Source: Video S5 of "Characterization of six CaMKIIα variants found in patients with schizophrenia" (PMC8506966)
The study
The authors take six variants of the kinase CaMKIIα found in patients with schizophrenia and test them in biochemical assays, HEK293 cells and cultured neurons.

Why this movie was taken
It is the wild-type case for comparing the distribution of CaMKII and its variants in live neurons given a chemical LTP (cLTP) stimulus. The cells are dissociated rat hippocampal neurons (about 14 days in vitro) expressing GFP-tagged wild-type CaMKIIα. The single greyscale panel is presumably the GFP-CaMKII channel. An intrabody against PSD-95, a marker of excitatory synapses, was co-transfected but is not evidently shown. The paper compares signal in dendritic spines with signal in the dendritic shaft. Stimulus: 100 µM glutamate plus 10 µM glycine for 1 min, then washout, at 34°C. Images are maximum projections of deconvolved z stacks (0.3 µm steps). The file has 14 frames; the frame interval, the frame at which stimulus is added and the scale are not given.

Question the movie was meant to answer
Does the distribution of GFP-CaMKII within the dendrites change over the recording, and if so where and when?

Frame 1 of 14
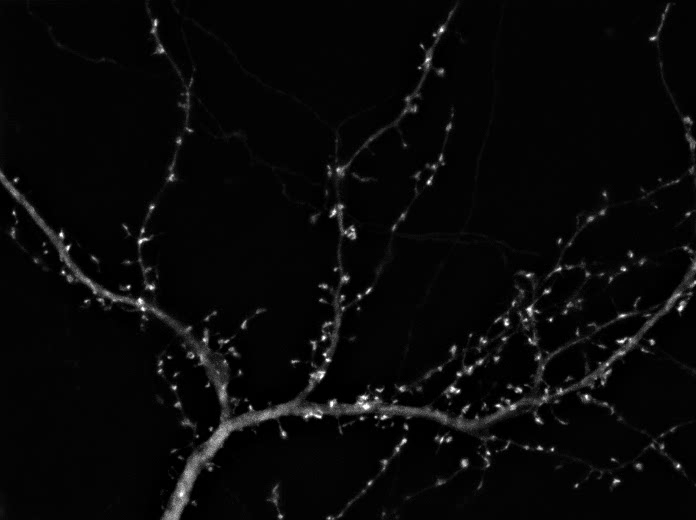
The dendritic arbor of one hippocampal neuron carries GFP-tagged wild-type CaMKIIα, a twelve-subunit kinase that sits beside excitatory synapses and converts calcium entry into lasting synaptic strength. Thick primary dendrites split into thinner branches studded with spines, the small protrusions that each usually receive one glutamatergic input. In unstimulated neurons, much of the kinase is known to be diffusible or loosely bound to F-actin, which concentrates it in spines. When glutamate, with glycine as co-agonist, opens NMDA receptors, Ca2+/calmodulin activates CaMKII, which autophosphorylates at T286 and binds the receptor subunit GluN2B, accumulating at the postsynaptic density. The cLTP stimulus should drive that move, and the movie asks whether kinase shifts from shaft to spines.

Here the kinase is already enriched in many spines: heads are brighter than the thin shafts beside them, and on the main dendrite some outshine even the much thicker shaft. A smooth, substantial pool still fills the shafts, most strongly in the thickest trunk, where projection through a larger volume adds signal. This resembles a resting distribution, with a shaft reserve available for recruitment, so the frame probably precedes stimulation, though nothing in it marks the timing. The dendrites are smooth and unbeaded, suggesting a healthy cell.

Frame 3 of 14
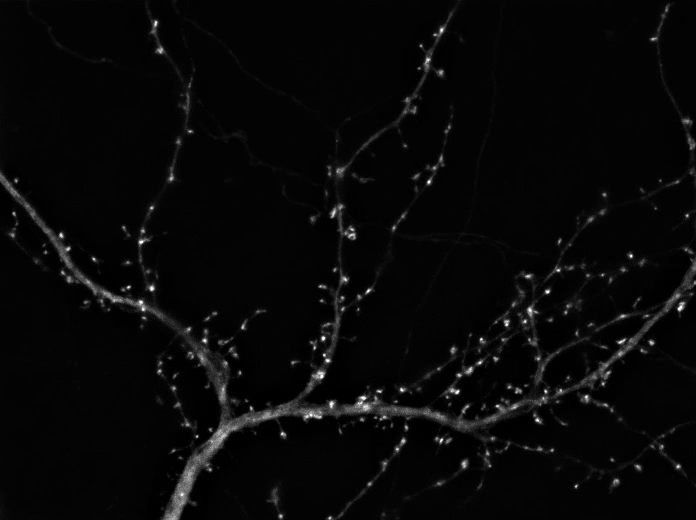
The CaMKII distribution stays close to its resting state through frame 3, with at most a slight tightening inside spines. Frames 1 and 2 are nearly alike. By frame 3 some spine signals look a little more compact, for example the bright spot at the base of the stubby protrusion beside the swollen stretch of the left primary dendrite. The rest of that protrusion is still filled, and a ring-shaped spine opposite it keeps its open centre, so most spines have not yet condensed.

A tightening this small could be the earliest effect of glutamate: Ca2+/calmodulin is known to release CaMKII from F-actin, freeing the activated kinase to concentrate at the postsynaptic density. Ordinary actin-driven changes in spine shape or a small focus shift would look the same, so the stimulus cannot be dated from this step.

The shafts remain smoothly filled and no more grainy than before. Shafts and spines have both dimmed by roughly a tenth since frame 1, which fits bleaching better than transfer of kinase from one to the other.

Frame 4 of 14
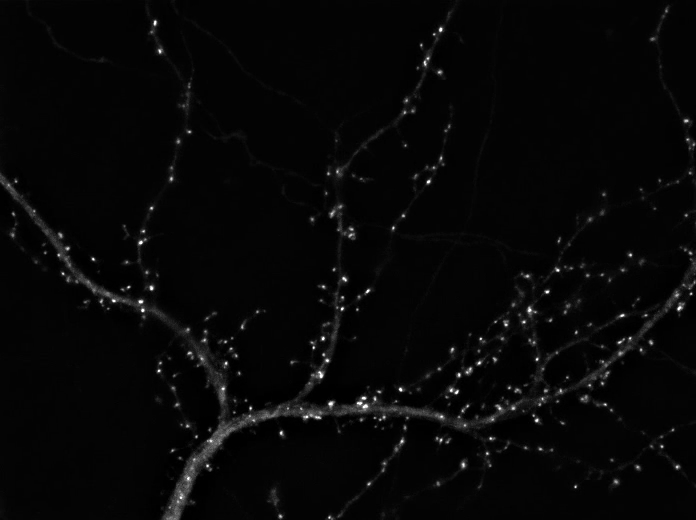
CaMKII now leaves its diffuse state and condenses into compact spots across the whole arbor in a single frame step. Spine signal that filled whole heads collapses into small spots: the ring-shaped spine beside the left primary dendrite closes up, and the stubby protrusion near it resolves into two spots. The smooth signal in the thick shafts drops by about a third, while the typical spine spot keeps its peak brightness, so spines gain contrast over shafts. Because every branch changes together, the trigger is probably the bath stimulus, arriving around frame 3 or 4. Capture of Ca2+/calmodulin-activated kinase at a site smaller than the spine head, most likely by GluN2B at the postsynaptic density, would explain why the spots shrink.

The contrast does not show that kinase moved from shaft to spine. Total signal falls by about a quarter in thick dendrites and in the spiny thin branches alike, so the visible event is condensation within each compartment. Bleaching, a fall in pH that dims GFP, or clipping of the brightest spots could cause the shared loss.

The shafts begin to reorganise too: discrete spots stand out in the trunk and main branch, and the swollen stretch of the left dendrite turns faintly grainy. These may be spines seen end-on, synapses on the shaft, or self-associated kinase; the PSD-95 channel would help distinguish them.

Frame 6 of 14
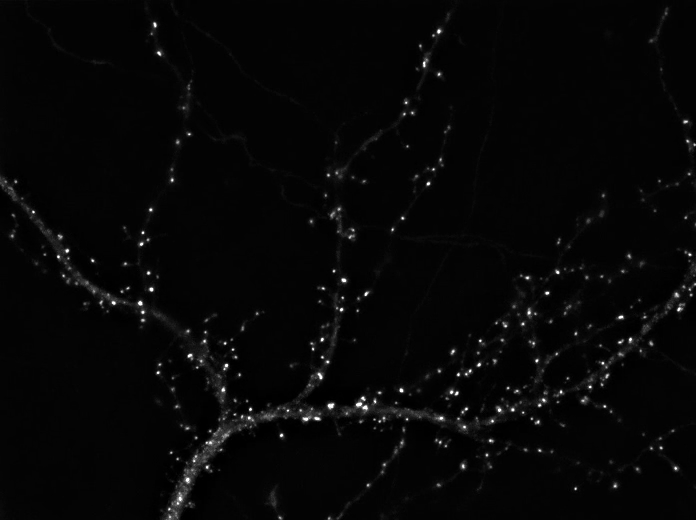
CaMKII in the thick dendrites now breaks up into fine grains, extending the shaft clustering that began at frame 4. The trunk, main branch, right primary dendrite and swollen stretch of the left primary dendrite are already speckled at frame 5 and clearly granular by frame 6, advancing together. The distal left primary dendrite and the middle branch lag: they have only light speckling by frame 6.

In spines, condensation is mostly complete by frame 5. After that some spots, chiefly the strongest, brighten a little, but about as many weaken, as expected if most of the kinase already inside each spine has been captured.

The shaft grains are too many and too small to all be spines seen end-on, which shifts the balance toward clustering within the shaft. Activated CaMKII holoenzymes are known to aggregate, especially at low ATP and low pH (PMC9775128), so self-association is probably part of it. Shaft synapses could contribute: in younger hippocampal cultures, most CaMKII puncta induced by several minutes of glutamate lie at presynaptic markers (PMC11039796). Loss of the smooth shaft signal therefore reflects local clustering, and thick dendrites and spiny branches still dim in parallel, with no clear sign of export to spines. The dendrites show no obvious beading.

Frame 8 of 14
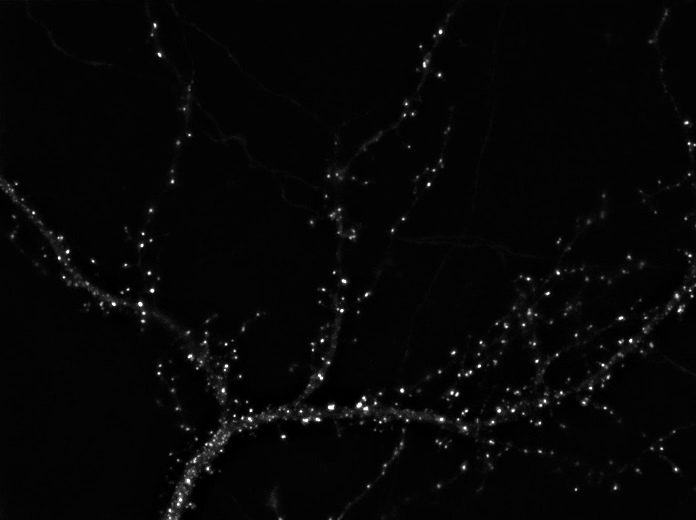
CaMKII clustering now proceeds mainly in the shaft, while the spine spots have stopped gaining. In the trunk and main branch, the grains of frame 6 sharpen into discrete puncta through frames 7 and 8, and the smooth signal in the thick dendrites is down to about two fifths of its starting level. The distal left primary dendrite, only lightly speckled at frame 6, becomes clearly punctate. Most spine spots hold their positions without brightening, and more of them weaken than strengthen, so synaptic capture has probably run its course, although the brightest spots are saturated on this display and could hide a gain.

Activated holoenzymes are probably still joining existing clusters, drawing down the mobile kinase around them. Self-association should be favoured where kinase is concentrated, which would fit the dense puncta in the thick trunk. The middle branch above its lowest stub and a dim stretch of the left primary dendrite stay smoother, so clustering is uneven within one neuron; local calcium or binding partners could also contribute. Neither spine spots nor shaft puncta show clear dispersal yet.

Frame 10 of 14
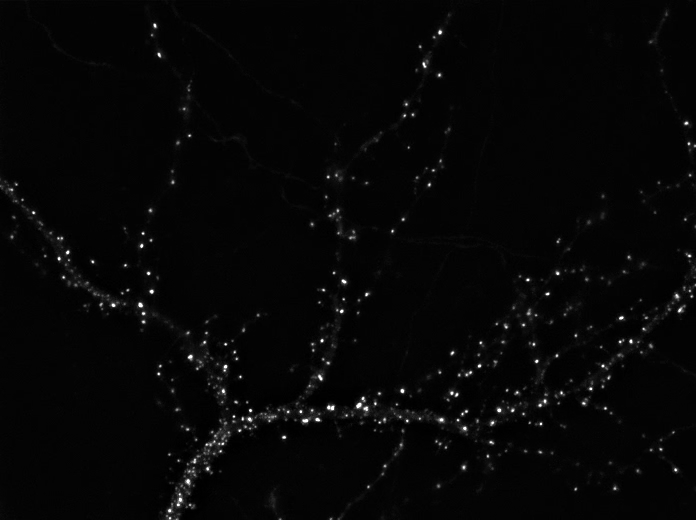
Clustering in the shaft continues and now reaches dendrites that had lagged behind. At the base of the middle branch, the lowest stub already held grains at frame 8, and the stretch just above it turns finely granular by frame 10. Puncta in the trunk and main branch stand out more sharply as the haze between them thins. The dim stretch of the left primary dendrite fades with few obvious new puncta. The delay in the middle branch suits self-association that depends on local kinase concentration, though slower or weaker calcium entry there would look the same.

Spine spots stay in place, and few clearly brighten; some on the thin upper-left dendrite even look weaker. Little net capture at synapses is therefore evident, and the remaining mobile kinase probably goes mainly into shaft clusters. Some of the dimming may be bleaching, since thin processes without puncta fade too, but bleaching cannot create new grains. The persistence of both spots and puncta suggests stable binding, although without a known washout time it cannot be called post-stimulus retention.

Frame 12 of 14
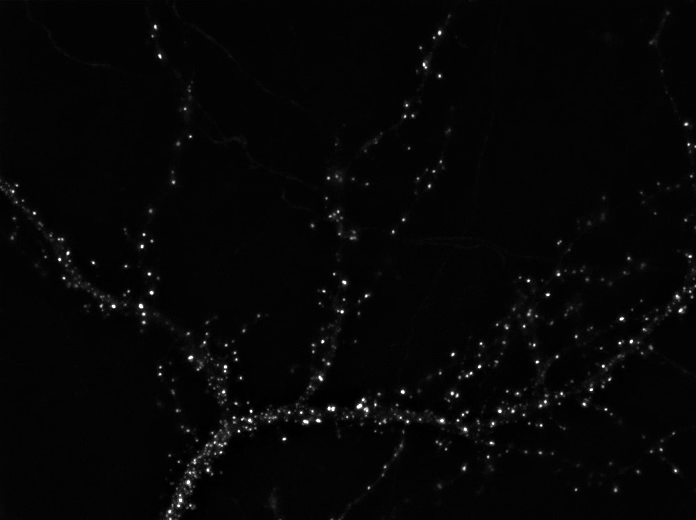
The CaMKII distribution is approaching a plateau, with the last of the visible diffuse pool in the thick dendrites still consolidating. From frame 10 to 12 the haze between puncta in the thick dendrites thins by about a fifth, and the fine grains at the base of the middle branch resolve into separate spots. That branch thus follows the trunk's course with a delay, so its earlier smoothness reflected slower clustering rather than an inability to cluster.

The brightest spine spots, including the pairs along the main branch, stay in place without clear growth, and many weaker spots dim slightly. Bleaching or slow unbinding could explain this. Slowing would be expected as free kinase runs low, though calcium falling after washout would slow it too. In younger hippocampal cultures, CaMKII clusters formed during 3 min of glutamate last at least an hour after washout (PMC11039796), so persistence here need not mean that calcium is still high. Either the kinase remains bound or recovery has not begun.

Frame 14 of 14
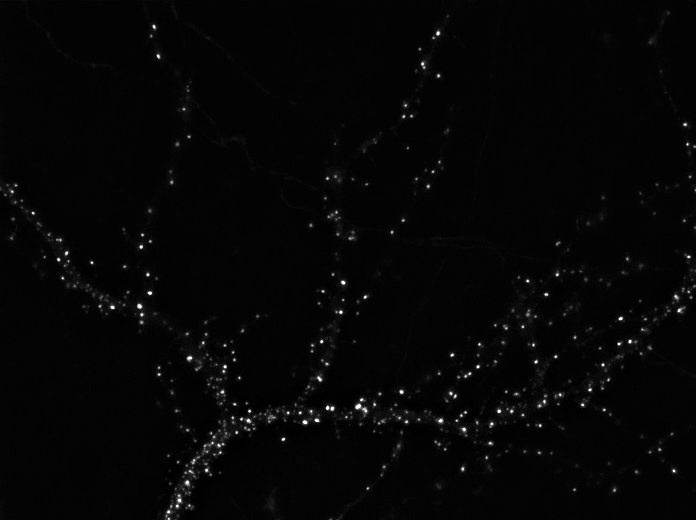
The CaMKII distribution is now close to its plateau. Between frames 12 and 14 the spine spots and the brightest puncta, including the close pairs along the main branch, persist without clear growth. The haze between puncta in the thick dendrites still thins, by about 15 percent, while their total signal falls only about half as much, so a little diffuse kinase is probably still joining clusters on top of any bleaching.

No cluster visibly dissolves and the smooth shaft pool does not return, so the kinase probably remains tightly bound: to GluN2B at synapses, and to other holoenzymes or unidentified partners in the shaft. Autophosphorylation at T286 could prolong this after calcium falls, but sustained calcium would look the same.

Across the movie, then, CaMKII goes from largely diffuse to punctate. Spines and thick shafts both begin at frame 4; spines are mostly condensed by frame 5, whereas shaft puncta keep sharpening for the rest of the recording, latest in the upper base of the middle branch. Thick dendrites and spiny branches lose total signal in nearly equal proportion, so the rising spine-to-shaft contrast mainly reflects clustering within each compartment and does not by itself measure export into spines.

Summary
CaMKIIα is a twelve-subunit kinase that turns synaptic calcium entry into lasting changes in synaptic strength. Calcium/calmodulin activates it and exposes binding sites, so a mobile pool can become trapped at partners such as GluN2B or, under strong load, by self-association.

In frames 1–3 this neuron's kinase fills the shafts smoothly and is already enriched in many spines. At frame 4 it condenses abruptly: spine signal collapses into compact spots across the arbor, the smooth signal in thick shafts drops by about a third, and the first discrete spots appear in the shafts, probably the response to glutamate/glycine. Spines are mostly condensed by frame 5. The shafts go on changing: granular by frames 5–6, punctate in the trunk and primary dendrites by frame 8, and last in the upper base of the middle branch at frames 10–12. Frames 12–14 are close to a plateau: spots and puncta persist, and the smooth pool does not return. GluN2B binding and self-association probably account for these changes, but neither is imaged directly.

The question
Yes. GFP-CaMKII changes from largely diffuse to punctate, starting in spines and thick shafts together at frame 4. Spines finish almost at once; shafts keep clustering over most of the recording, latest in the upper base of the middle branch. Frames 3, 4, 8 and 14 show the sequence best.

The movie answers where and in what order clearly, but when only in frames, because the interval, stimulus and washout are unmarked. It does not show net movement from shaft to spines: spine spots gain contrast mainly because the diffuse shaft signal falls, and total signal drops in nearly equal proportion in thick dendrites and in spiny branches, to a little under half by the end. Bleaching, GFP dimming and saturation of the brightest spots limit any measure of transfer. A companion neuron from the same study, whose construct is not stated, dims by a similar amount without comparable condensation, so dimming alone does not create puncta. Without the PSD-95 channel, some shaft puncta could be synapses. One neuron without an unstimulated control cannot prove that the stimulus caused the change.

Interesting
1. Spine condensation and shaft clustering start together, but the shaft takes many frames longer and is uneven: the distal left primary dendrite and the middle branch are late, and a dim stretch of the left dendrite gains few puncta. Local kinase concentration or calcium could set the pace. The lag is clear; the cause is uncertain. Calcium imaging across expression levels, with a self-association-deficient mutant, would test it.

2. The brightest final spots, including pairs along the main branch, mostly lie where spines were already among the brightest in frame 1. Initial enrichment may mark synapses with more binding sites. I am fairly confident of the positional match, but spine volume could explain it. Tracking each spine with a cell fill and PSD-95 label would separate these.

3. Faint, thin processes without obvious spines stay mostly smooth through frame 14. They may be axons with too little kinase or calcium to cluster. The smoothness is fairly clear, but dim puncta could be missed and their identity is a guess. Axonal markers, calcium imaging and more sensitive detection would test this.

